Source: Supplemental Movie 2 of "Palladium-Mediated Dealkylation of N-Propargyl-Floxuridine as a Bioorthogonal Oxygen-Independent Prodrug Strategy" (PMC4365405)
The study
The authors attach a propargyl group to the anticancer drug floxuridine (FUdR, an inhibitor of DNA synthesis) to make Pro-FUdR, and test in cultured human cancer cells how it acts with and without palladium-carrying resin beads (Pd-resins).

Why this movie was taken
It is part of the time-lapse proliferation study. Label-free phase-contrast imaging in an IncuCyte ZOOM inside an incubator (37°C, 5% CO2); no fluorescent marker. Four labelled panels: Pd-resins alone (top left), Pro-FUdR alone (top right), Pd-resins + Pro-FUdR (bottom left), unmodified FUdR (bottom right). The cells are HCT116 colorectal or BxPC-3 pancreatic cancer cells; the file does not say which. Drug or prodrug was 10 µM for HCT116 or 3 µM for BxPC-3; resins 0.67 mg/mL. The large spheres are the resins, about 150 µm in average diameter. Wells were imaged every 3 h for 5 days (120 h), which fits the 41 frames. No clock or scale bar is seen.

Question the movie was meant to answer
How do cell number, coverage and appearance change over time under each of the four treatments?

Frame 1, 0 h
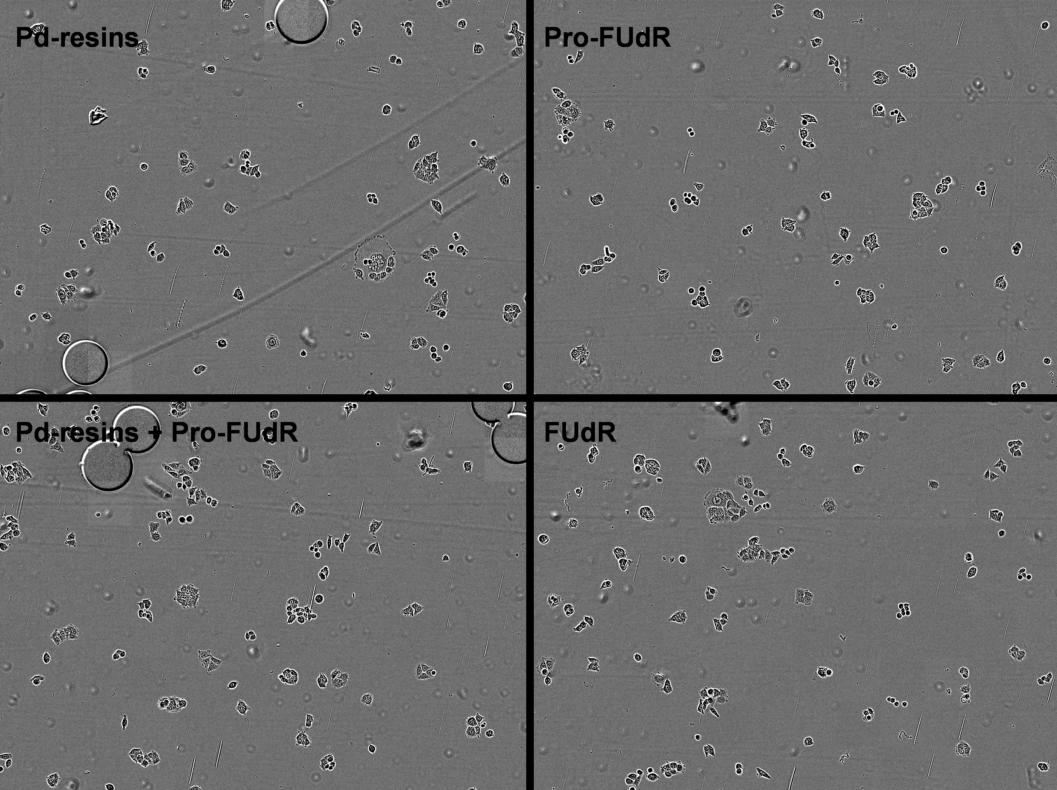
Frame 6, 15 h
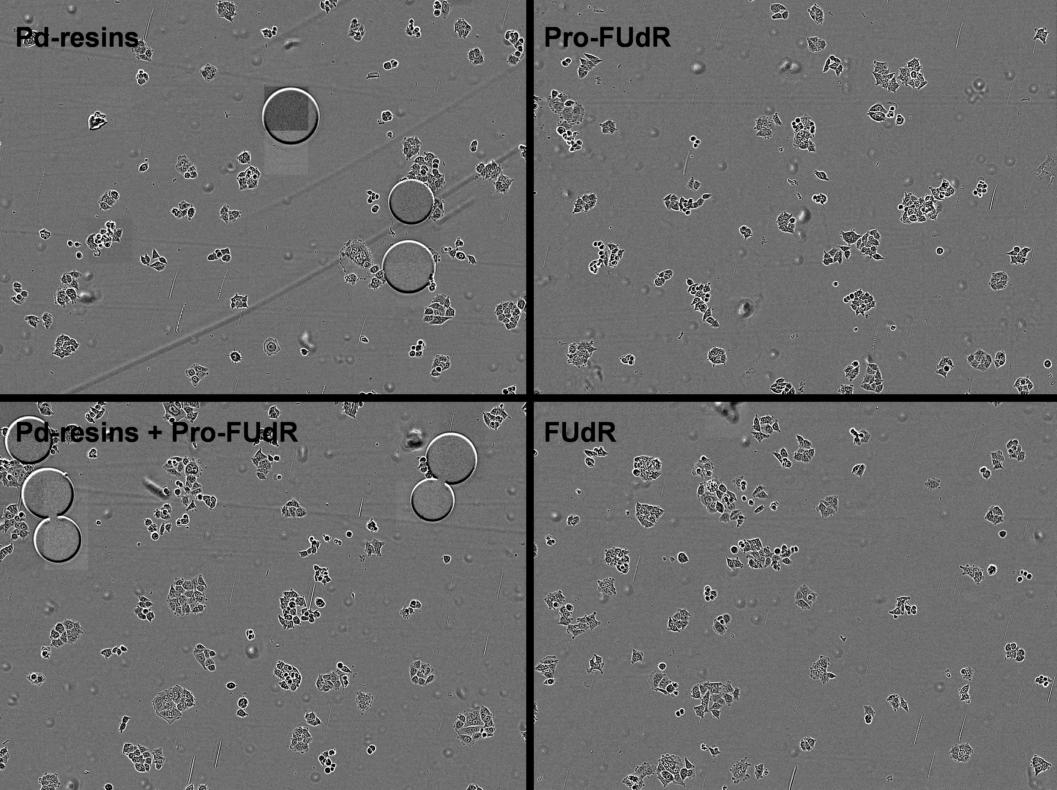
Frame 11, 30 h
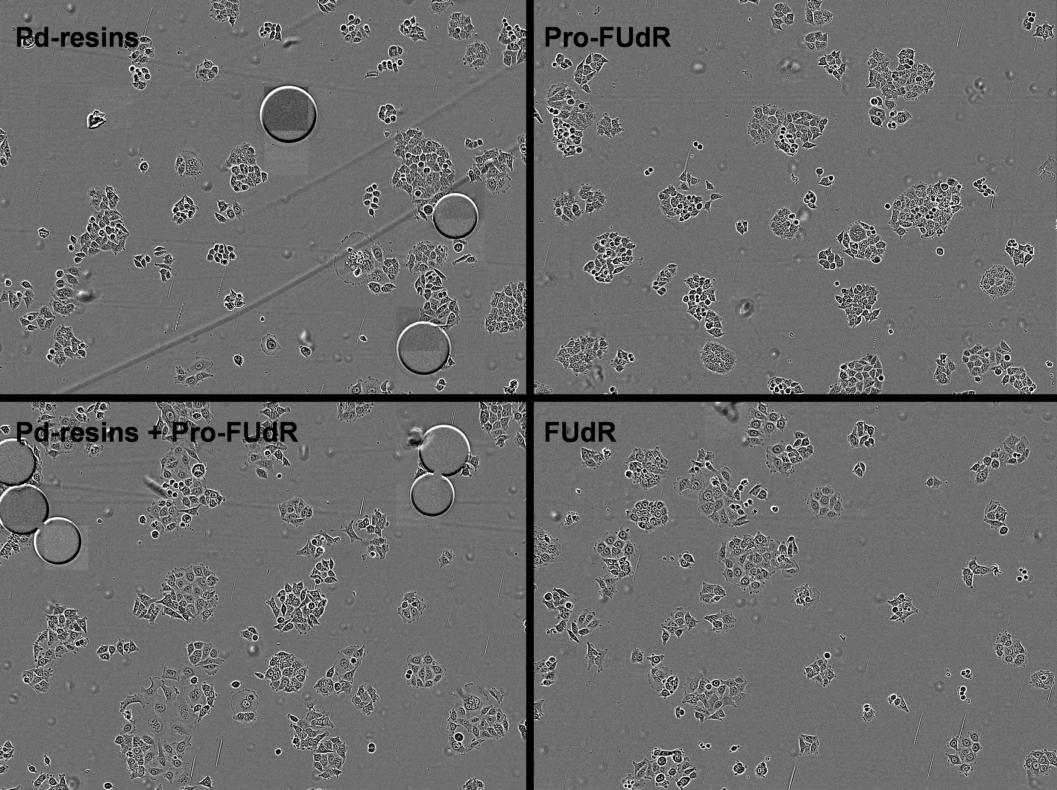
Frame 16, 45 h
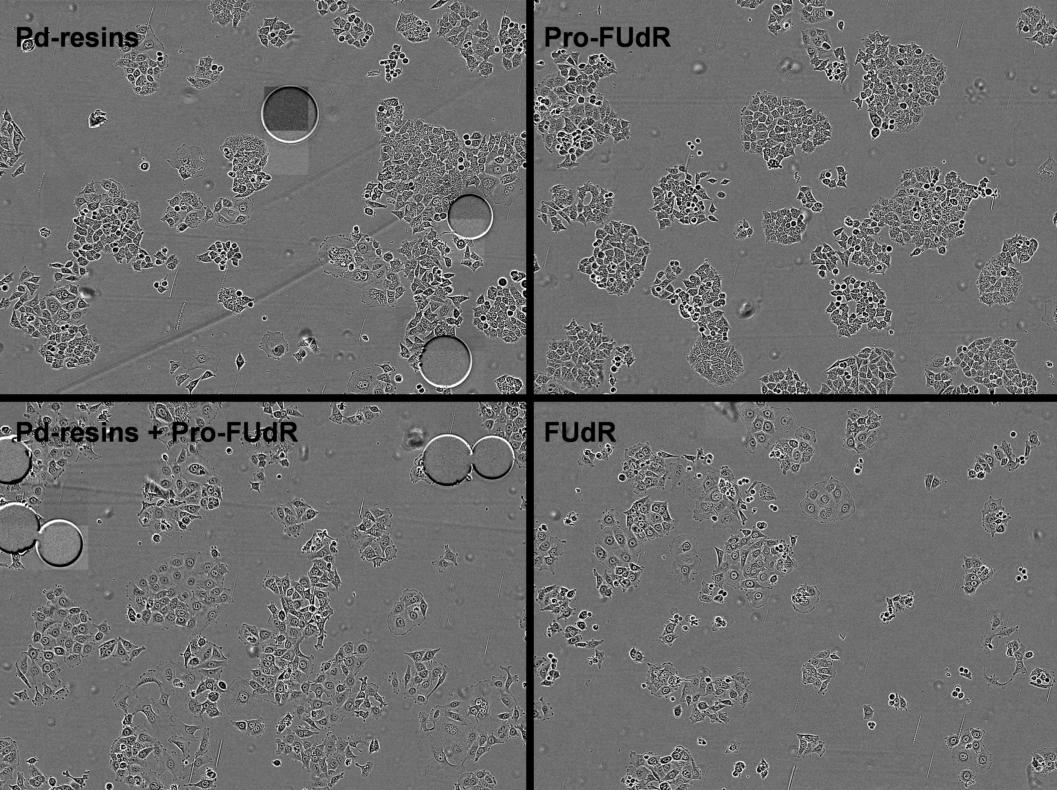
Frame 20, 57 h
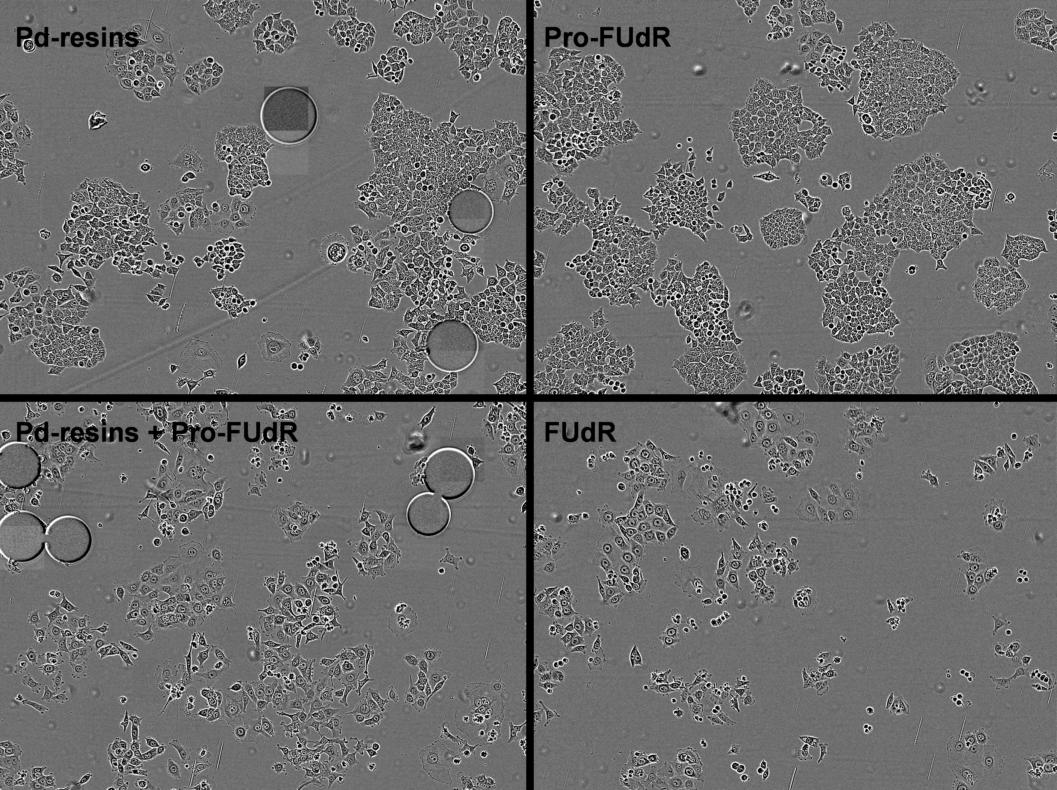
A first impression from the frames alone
One giant cell or cell-in-cell body rounds up for most of a day, re-attaches as a spindle and survives five days without visibly dividing. Seen: the body has a wide thin margin and many internal bodies from 0 h. It retracts and respreads repeatedly to about 45 h, pulls in from 48 h and is a round refractile body by 57 h. It stays largely round until about 72 h, then puts out processes, joins the sheet edge and lies as a thick elongated body with distinct internal bodies to 120 h. No separation into daughters is visible at 3 h sampling. Known: ordinary mitotic rounding lasts about an hour, and polyploid cancer cells can stall in mitosis and slip out undivided. Inference: this could be a failed giant-cell mitosis with slippage, an entotic cell containing others, or a tight cluster. It is present before any treatment effect, so palladium is not implicated.

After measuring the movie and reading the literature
One giant cancer cell rounds and respreads undivided
One unusually large, inclusion-filled body in a cancer cell culture, already there when filming began, slowly drew into a ball for about a day, spread again as a thick spindle and was still changing shape after five days with no visible division; what it is cannot be settled from this film.

The decisive tests cannot be run here: no nuclear, membrane or viability label exists, and frames are 3 h apart. What follows is one body, one well.

The body is real. In the palladium-resin panel a single object, with one beaded lamella and a centre packed with small bodies, is present in the first frame and was followed by eye through 41 of 41 frames. For 45 h it draws in and spreads, at its widest perhaps 200 micrometres across. From 48 h it pulls in slowly. Its traced rim is nearly circular from 51 to 72 h, smallest at 60-63 h and brightest at 66 h; it then enlarges, puts out short processes and is a spindle by 78 h. At 120 h it lies in the bare channel with distinct internal bodies. No daughters separate in 40 intervals. One refinement to the first reader: a thin margin remains to 63 h, so rounding without an obvious margin spans about 66-72 h.

What it is remains undecided. A giant cell contracting outside ordinary mitosis fits best, because onset is slow and internal bodies stay visible. But a failed mitosis of 4-7.5 h, as published for other giant cells, would fit inside the 66-72 h window, and a tight cluster is not excluded. The nearest published sequence is the entotic host, flat, then round, then flat again; HCT116 does form cell-in-cell structures, and engulfing senescent cells round up. Here, however, engulfment is unproven. By eye, dark bodies over the cell at 27-36 h give way to bright inclusions, yet peak tracking did not yield a continuous object: it missed the dark body at 30 and 33 h, and at 39 h the bright peaks belonged to something else.

It is not shown to be unique. The rim detector was run on ten frames and picks this body only when round; other objects score as high or higher in places. The second movie gave one partial parallel, a vacuolated cell that rounds and does not respread by the end. Palladium is not implicated by anything seen, since the body precedes any effect.

The paper reports growth and viability only. Figure 4e appears to show the same field at day 5 with the body unremarked, suggesting HCT116 cells. Undivided long-lived giant cells and rounding hosts are both known. What is left is a single unlabelled five-day example of modest interest.

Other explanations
1. Giant-cell mitosis that fails or slips, about 20%. For: rounding strongest at 66 h, then respreading undivided (18.3 to about 25 px). Restitution multipolar endomitosis without daughters is published, events of about 4.25 and 7.5 h (PMC9957731), which would fit the 66-72 h window. Against: slow onset from 48 h, margin to 63 h, internal bodies visible when round. Untested without chromatin label.
2. Tight cluster or cyst of ordinary cells, about 20%. For: internal bodies are cell- or nucleus-sized, some separately outlined at 36-39 h; a small neighbour lies within the outline at 18 h and is not separate at 21 h. Against: one lamella, one smooth refractile rim, pointed spindle later, no outgrowth while neighbours form a sheet. Untested without membrane label.
3. Contraction from stress or crowding by the advancing sheet, about 5%. For: neighbours press its right side as it retracts. Against: it later respreads against that sheet.
4. Imaging artefact, under 1%: seen in 41 of 41 distinct frames and, by eye match, in Fig. 4e.

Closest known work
Nearest: PMC5624876 (opened, passages): adherent A431/MCF7 entosis; host flat with lamellae, then shrunken and round, then flat with debris; 13 MCF7 entotic cells traced hourly, stages about 1, 7, 3, 3 and >24 h. Same order of shapes; differs in cell line, identified inner cells and the giant size here.
PMC5505699 (opened, passages): constitutive mitotic entosis in adherent HCT116 by time-lapse; hosts more often multinucleate. Same likely cell line; the passages read give no five-day host fate.
PMC9632905 (opened, passages): drug-induced senescent tumour cells engulf neighbours; predator rounds and detaches. Differs: drug-induced, labelled.
PMC9957731 (opened, passages): ovarian PGCCs with intracellular cells and restitution endomitosis.
PMC5177773 (opened, passages): paclitaxel-induced giant cell cycle, ovarian lines.
PMC5343895 (opened, passages): irradiated p53-/- or p21-/- HCT116 giant cells adherent for up to three weeks; <5% in parental after 8 Gy.
PMC5923373 (opened, passages): review, spontaneous giant cells in tumour lines, viable but not forming colonies.
PMC12524069 (opened, passages): spontaneous entosis in adherent BxPC-3.
What is left as new: one unlabelled five-day record of contraction and respreading, without identified contents.

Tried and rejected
Palladium as cause: not supported, body present in frame 1, n=1. First rim detector: label letters won; second run returned nothing; third worked on 10 frames but missed the body outside its round phase. Engulfment by peak tracking: failed to give a continuous track. Comparison objects: an FUdR-panel round cluster keeps separate cell borders, and a large Movie 1 ring looks like an inert sphere with debris. An enlarged Pro-FUdR cell rounds at frame 15 and is not seen as a giant at frame 16 (one case, division not resolved). Possible daughters at 36-39 h: two large cells near (365,280) and (378,291) seem to come from a neighbouring cell that rounds at 36 h, not from this body, by eye at 3 h spacing.

